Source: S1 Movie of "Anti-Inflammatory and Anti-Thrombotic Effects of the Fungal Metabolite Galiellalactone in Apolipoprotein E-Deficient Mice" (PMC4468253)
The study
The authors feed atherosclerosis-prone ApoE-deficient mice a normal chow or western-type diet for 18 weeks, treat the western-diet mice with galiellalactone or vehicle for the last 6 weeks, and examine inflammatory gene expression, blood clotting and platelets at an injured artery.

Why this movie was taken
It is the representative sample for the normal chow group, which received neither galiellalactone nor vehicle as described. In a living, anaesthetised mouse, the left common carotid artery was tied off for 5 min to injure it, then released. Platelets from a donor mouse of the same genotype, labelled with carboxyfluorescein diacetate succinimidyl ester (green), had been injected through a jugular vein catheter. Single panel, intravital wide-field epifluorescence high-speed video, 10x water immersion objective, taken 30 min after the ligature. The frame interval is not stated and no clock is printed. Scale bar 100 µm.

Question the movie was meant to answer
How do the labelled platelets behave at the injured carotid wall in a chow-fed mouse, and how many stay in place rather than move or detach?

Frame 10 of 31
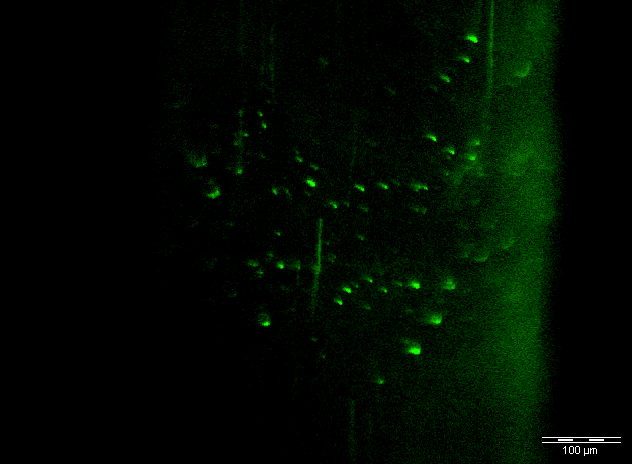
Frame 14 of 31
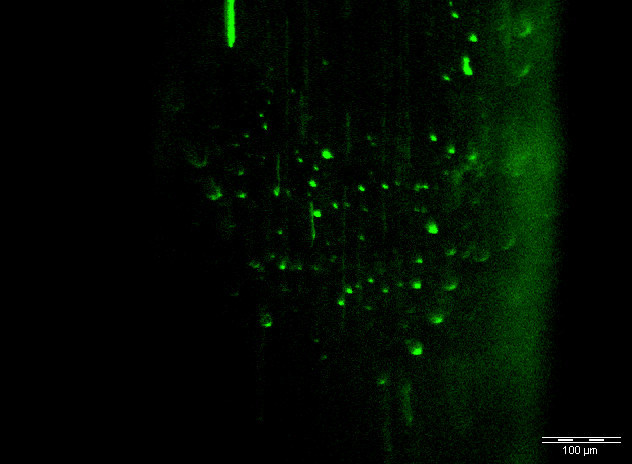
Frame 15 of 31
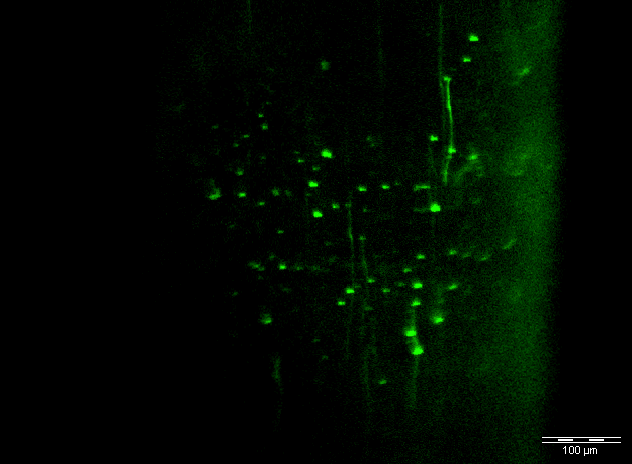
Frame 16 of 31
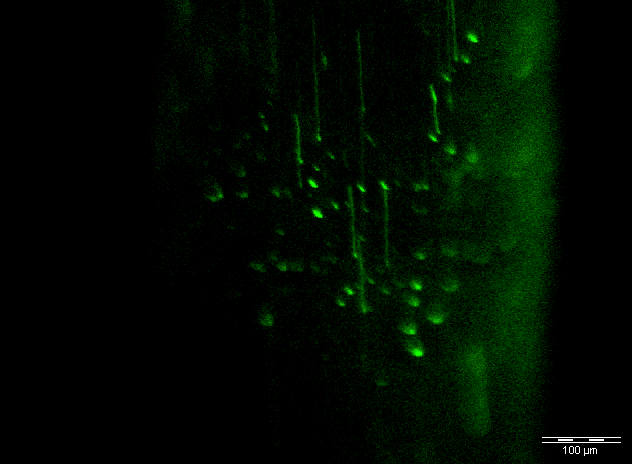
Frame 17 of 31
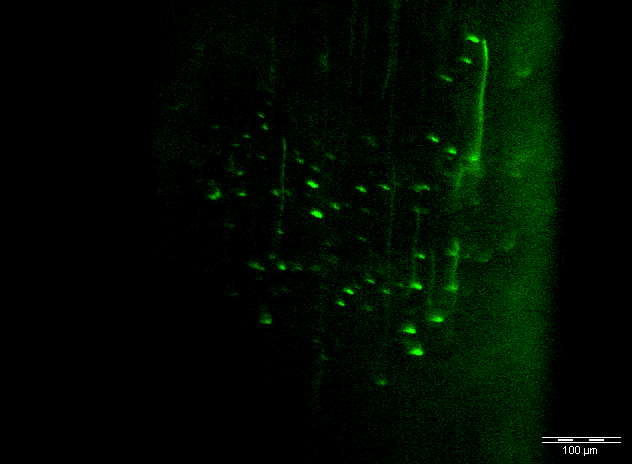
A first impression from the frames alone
Slow shifts of newcomers point from the lower row toward the upper row, which would reverse the tentative flow direction. Seen in frames: several newcomers shift the same way along the axis while held neighbours stay put. These are the body between the rows (frames 7-8), two bodies in frames 13-14, the body well above the upper row (frames 22-25) and the body just above that row (frames 28-29). In frame 20 a short track below ends in a faint spot above, and a full-brightness body sits there in frame 21, which reads as a landing in progress. In frame 8 the body held since frame 7 has a track leaving it toward the upper end, and it is gone in frame 9. Inference: blood probably flows from the lower row toward the upper row, since translocating platelets normally creep downstream. The frame 9 track and the body beside the large spot in frame 10 would then be unrelated cells, and the proposed 130 µm downstream recapture in the notes would be wrong. Against this, a capture at frame 23 lies below the end of a frame 22 streak.

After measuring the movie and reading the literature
Newly landed platelets creep one way
When a bright platelet on the injured artery wall shifts by a few micrometres from one frame to the next, it nearly always shifts toward the top of the picture (16 of 17 shifts in this movie), which probably shows which way the blood was flowing, although no record of the flow direction is given.

Platelets caught on an injured artery often do not stop at once: they tether, slide a little with the blood, then hold or let go. The first reader saw newcomers shift toward the upper row of held platelets and inferred that blood flows that way.

What cannot be settled comes first. No flow record or frame interval is given, and single streaks do not show their direction. A systematic test of streaks beside landing and departing bodies did not decide, and the longer-range streak correlation is null here and in the vehicle movie, weakly upward in the galiellalactone movie.

The shifts themselves are real. Under a strict test that accepts only unambiguous partners, 17 of 550 frame-to-frame steps exceed 2 px (2.5 µm), and 16 of the 17 go up. Sideways steps are balanced, 11 to 8. Shuffled frames give 17 to 17, reversal flips the bias, and 17 of 24 planted downward steps were found. Every body the reader named moves up against its neighbours: 4.6 px in frames 7-8, 3.3 and 1.8 px in frames 13-14, 8.1 px over frames 22-25, and 8.1 px in frames 28-29. Field drift ran the other way.

Looser counts are weaker. By net shift, 11 newcomers went up, 4 down and 15 stayed still of 30 (p=0.12), so only some newcomers slip. Enlarged, the four down links did not convince, but neither did about four up links.

The other movies agree: 35 up to 3 down with galiellalactone, and 59 to 30 in the crowded vehicle movie. In the latter, held spots lean the same way.

That creep means downstream is inference. Platelets are described as translocating along the shear direction (PMC5021522), and a 26 µm step between frames 14 and 15, if it is one body, is hard to credit to crawling. A few landings show a track just below the site. The frame 20 landing has signal on both sides, so it does not help. The frame 8 track leaves its body upward, as claimed, though a frame 9 track begins near the vacated site, about 7 px aside. Recapture lower down is unlikely, not excluded. I put bottom-to-top flow at 0.85.

The source paper counts only cells that neither move nor detach. Its one relevant figure carries no flow arrow, and a word search for direction or rolling finds nothing. Rolling of platelets in living mouse arterioles is already in print (PMC3665258). What remains is practical: a likely orientation for these three movies. Mechanism, and any effect of diet or drug, are untested.

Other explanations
1. Drift or registration artefact, about 2%. Against: shifts hold against local neighbours and in raw coordinates, held spots stay near zero, and drift was toward the bottom, opposite to the shifts.

2. Mislinking of different bodies, about 2%. For: several automatic links were wrong in both directions. Against: shuffled frames give 17 to 17, and the strict test gives 16 to 1.

3. Flow is top to bottom and bodies move upstream (crawling or retraction), about 8%. For: streak tests did not establish direction, and the frame interval is unstated. Against: a single step of about 21 px (26 µm) between frames 14 and 15, if one body, is too large for crawling unless frames are far apart; upstream surface movement of platelets is not established (background knowledge).

4. Backflow phase sampled by the camera, about 2%. Untested; mean carotid flow is forward (established knowledge).

5. Recapture of the frame 7-8 body as the frame 10 body about 102 px (128 µm) lower. For: the frame 9 track starts near the vacated site. Against: that track is about 7 px to one side, the frame 8 track points up, and it would run against the inferred flow. Unlikely, not excluded.

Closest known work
Nearest: PMC3665258 (opened), platelet rolling in mouse arterioles by intravital microscopy, defined as under 5% of the fastest platelet velocity. Same: transient slow platelet movement on a vessel wall in living mice. Differs: skinfold arterioles and TNFα inflammation, speed rather than signed direction.
PMC5021522 (opened): platelets translocate along the shear force direction. Same principle; differs in being single-platelet force probing.
PMC4284388 (opened): review; VWF-GPIb supports tethering and translocation before firm adhesion.
PMC4468253 (source, opened): counts held cells only.
PMC4851362 (opened): injured rat artery; no match for direction or translocation.
PMC9138361 (opened): platelet adhesion in ApoE-deficient mice; no creep in the passages found.
Left as new: only the signed shifts in these three movies and the flow direction they suggest.

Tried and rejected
Arrival and departure streak test for flow: undecided in main, inconsistent in S2 and S3. Streak correlation at 40-110 px: null in main and S2, weak upward in S3. First automatic pair list (22 up, 7 down) replaced by the strict test, because enlarged views showed mislinks in comparable tracks. My earlier claim that most newcomers slip is withdrawn: 15 of 30 were still. The frame 21-22 shift of the top body (x 379 to 359) is sideways, so treated as a different body. The 'contrary' frame 23 capture (y 198) sits beside a frame 22 streak spanning about y 186-222, so it is uninformative.

